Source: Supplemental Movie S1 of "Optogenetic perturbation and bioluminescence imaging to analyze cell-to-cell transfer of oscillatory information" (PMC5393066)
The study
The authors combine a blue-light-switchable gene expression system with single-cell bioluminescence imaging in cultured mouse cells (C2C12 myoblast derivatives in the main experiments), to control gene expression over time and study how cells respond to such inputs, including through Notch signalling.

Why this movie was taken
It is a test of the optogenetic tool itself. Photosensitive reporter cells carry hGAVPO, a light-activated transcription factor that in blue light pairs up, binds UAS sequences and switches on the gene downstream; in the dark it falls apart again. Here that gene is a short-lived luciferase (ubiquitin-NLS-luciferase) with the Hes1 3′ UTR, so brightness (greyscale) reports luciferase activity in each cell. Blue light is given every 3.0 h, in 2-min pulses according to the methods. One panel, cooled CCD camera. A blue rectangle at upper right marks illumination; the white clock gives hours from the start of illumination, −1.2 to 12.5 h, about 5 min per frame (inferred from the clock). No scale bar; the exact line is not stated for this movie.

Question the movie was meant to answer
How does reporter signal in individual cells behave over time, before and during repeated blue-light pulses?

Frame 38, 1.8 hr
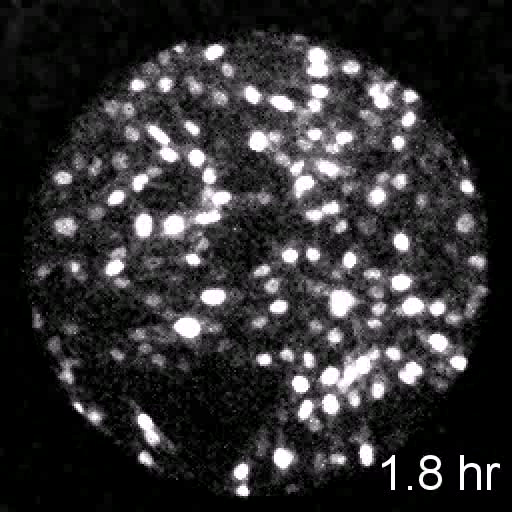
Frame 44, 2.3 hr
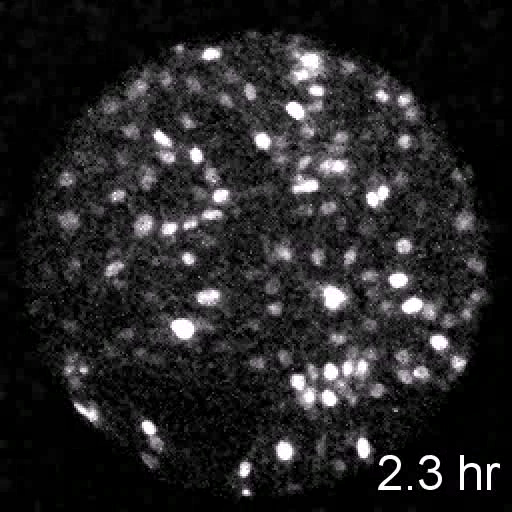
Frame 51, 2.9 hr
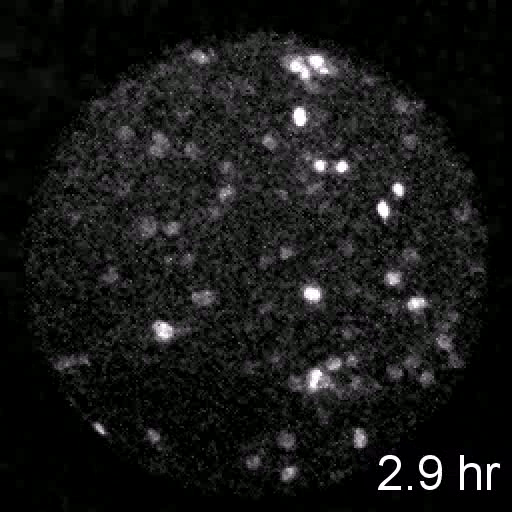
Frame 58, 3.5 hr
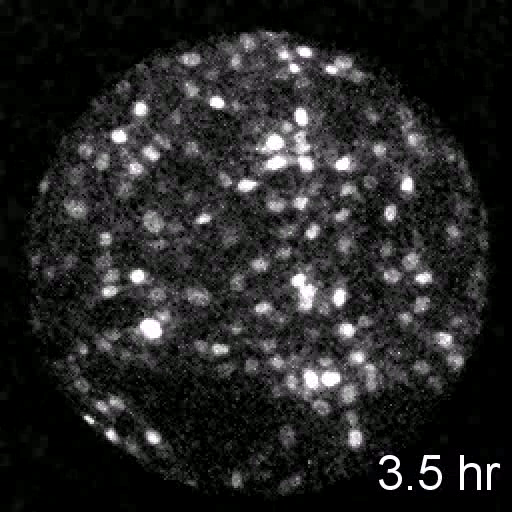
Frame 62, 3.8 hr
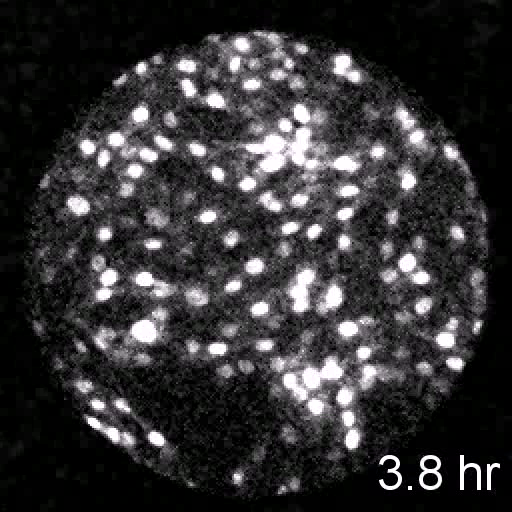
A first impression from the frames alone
Cells that appear to have just divided keep luciferase after most of the population has cleared it. At three of the four troughs, several of the brightest nuclei are close pairs or rows, compact and similarly bright. Some follow a nucleus that becomes diffuse and then splits (about 2.0 h and 10.2 h in the notes). Transcription and translation usually fall in mitosis, so extra synthesis is not the obvious cause. Proteasomal removal of a ubiquitin-tagged nuclear protein might slow while the nuclear envelope is open or soon after it re-forms. Alternatively, G2 cells may start with more enzyme, or rounding may concentrate the light. If removal does slow, a short-lived reporter would read division as prolonged promoter activity. Kinship is inferred because chromosomes are not visible.

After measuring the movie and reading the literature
Dividing cells hold their light while neighbours fade
In a film of mouse cells that fade together after each pulse of gene activity, two faint dividing cells measured without serious saturation kept their light through division while similar cells lost a third to three quarters of it, and four brighter dividing cells look the same.

Each blue-light pulse makes the cells produce a short-lived nuclear luciferase, and by the next pulse most have lost it. The first reader saw that the last bright nuclei are often pairs, and proposed that they are sisters that clear the enzyme slowly.

What could not be tested comes first. Nothing in this movie separates messenger from protein stability, no other movie offers a matched control, and divisions were found by eye because automatic detection failed.

The divisions themselves can be seen. The enzyme is nuclear, so nuclear breakdown shows as light spilling through a rounded cell before it gathers and parts into two. I followed six such cells; all six stayed bright. Four are saturated. The remaining two carry the argument. In one, summed light goes from 29.9k to 32.9k at separation while an adjacent cell of similar brightness falls from 33k to 16k over the surrounding fifty minutes. In the other it goes from 38k to 36k while matched cells keep a median of 38%. Both were faint, so a bright start is not the cause.

The first reading needs amending. Once divided, the clean daughter falls to 36% in forty minutes, controls to 42%; the other pair falls to 61%, controls to 63%. Removal is postponed, by roughly an hour, and not persistently slowed. Kinship was partly wrong too: two groups include an already separate neighbour, and many bright nuclei at the third trough never divided.

Some results count against a general rule. Pairing is absent by my statistic at the second trough. One nucleus near (375,340) becomes diffuse and fades without splitting, and one spot of a possible faint pair fades. An apparent early counter-example proved to be two unrelated nuclei.

The likeliest cause, an inference, is messenger protection. The authors' Supplementary Figure 1B shows that a more stable messenger alone turns this reporter's fall into a plateau. Short-lived messages barely decay in arrested mitosis, and decay is released at mitotic exit. A halt in protein removal together with reduced translation remains possible.

The passages and figures I consulted in the source do not report it; Figure 1F has unexplained high traces. I count it as a modest new case of known mitotic message stability, with a caution that division may mimic prolonged promoter activity. A nuclear marker, blocked translation, and the authors' SV40 construct or a luciferase without ubiquitin would decide.

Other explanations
1. Slower proteasomal removal of Ub-NLS-luciferase in mitosis (first reader's idea), about 25%. For: plateau begins around nuclear breakdown. Against: complete stop with undiminished translation should raise light clearly; it is flat, or up to 1.3-fold in A. A stop together with reduced translation fits equally well and is not excluded.

2. G2 cells start brighter: about 5% as sole cause. Several mothers were saturated; but A and B were faint, and an equally bright neighbour of A faded below it.

3. Rounding, focus or compaction concentrates light: about 10%. Wide-aperture sums are flat while neighbours lose light, from diffuse to compact stages; optics may explain A's late rise.

4. Changed luciferase chemistry (ATP, luciferin, pH): about 5%, untested.

5. Saturation or unrelated neighbours: about 5% for A and B. For the brightest pairs saturation is a real problem, and the row of three and upper-left trio each include a nucleus that was already separate.

Undivided nuclei can also be late and bright: at the third trough the brightest are mostly large undivided ones.

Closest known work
Nearest, PMC13187299 (opened): mRNAs stabilised in drug-arrested mitosis, median half-life 5.6 to 20.1 h, including very short-lived ones. Same: decay pauses in mitosis. Left as new: an apparent plateau of a short-lived luciferase through unperturbed divisions in living cells, in two measured cells.

PMC8806192 (opened): tested mRNAs stable in G2 and before anaphase, decay waves about 20 and 80 min after metaphase. Same: release after division. Differs: endogenous messages in RPE-1.

PMC5393066 (source, opened): same movie; no mention found.

PMC12974427, PMC3812159 (not opened): HES1 oscillation, degron comparison; no such effect in their openings. Searches 25, 26, 28-30, 34, 35, 37, 38 found no report of it; open literature only.

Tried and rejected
Automatic division detection: 758 candidates, unusable. So no blind forward test exists.

Per-track decay rates: members of late pairs rank roughly 85th-97th percentile for slowness at trough 1, but are saturated, and at f154-160 several fall to the 68th-87th (k -0.5 to -1.0 per h): against lasting slow removal.

Possible early counter-example near (75-92,174), f30-38: checked. They were two separate nuclei from f23 that approached each other, so not a division.

Further by-eye search of six regions: no clear division that faded normally. Unresolved: a nucleus near (375,340), f104-119, turns diffuse and fades without splitting, which would count against if mitotic; and a possible faint pair near (382-398,308), f107-118, of which one spot fades by about f115 and the other persists.

Trough 2 pair statistic negative (0 of 8); trough 3 positive but unreliable. Repeated frames only at light markers.

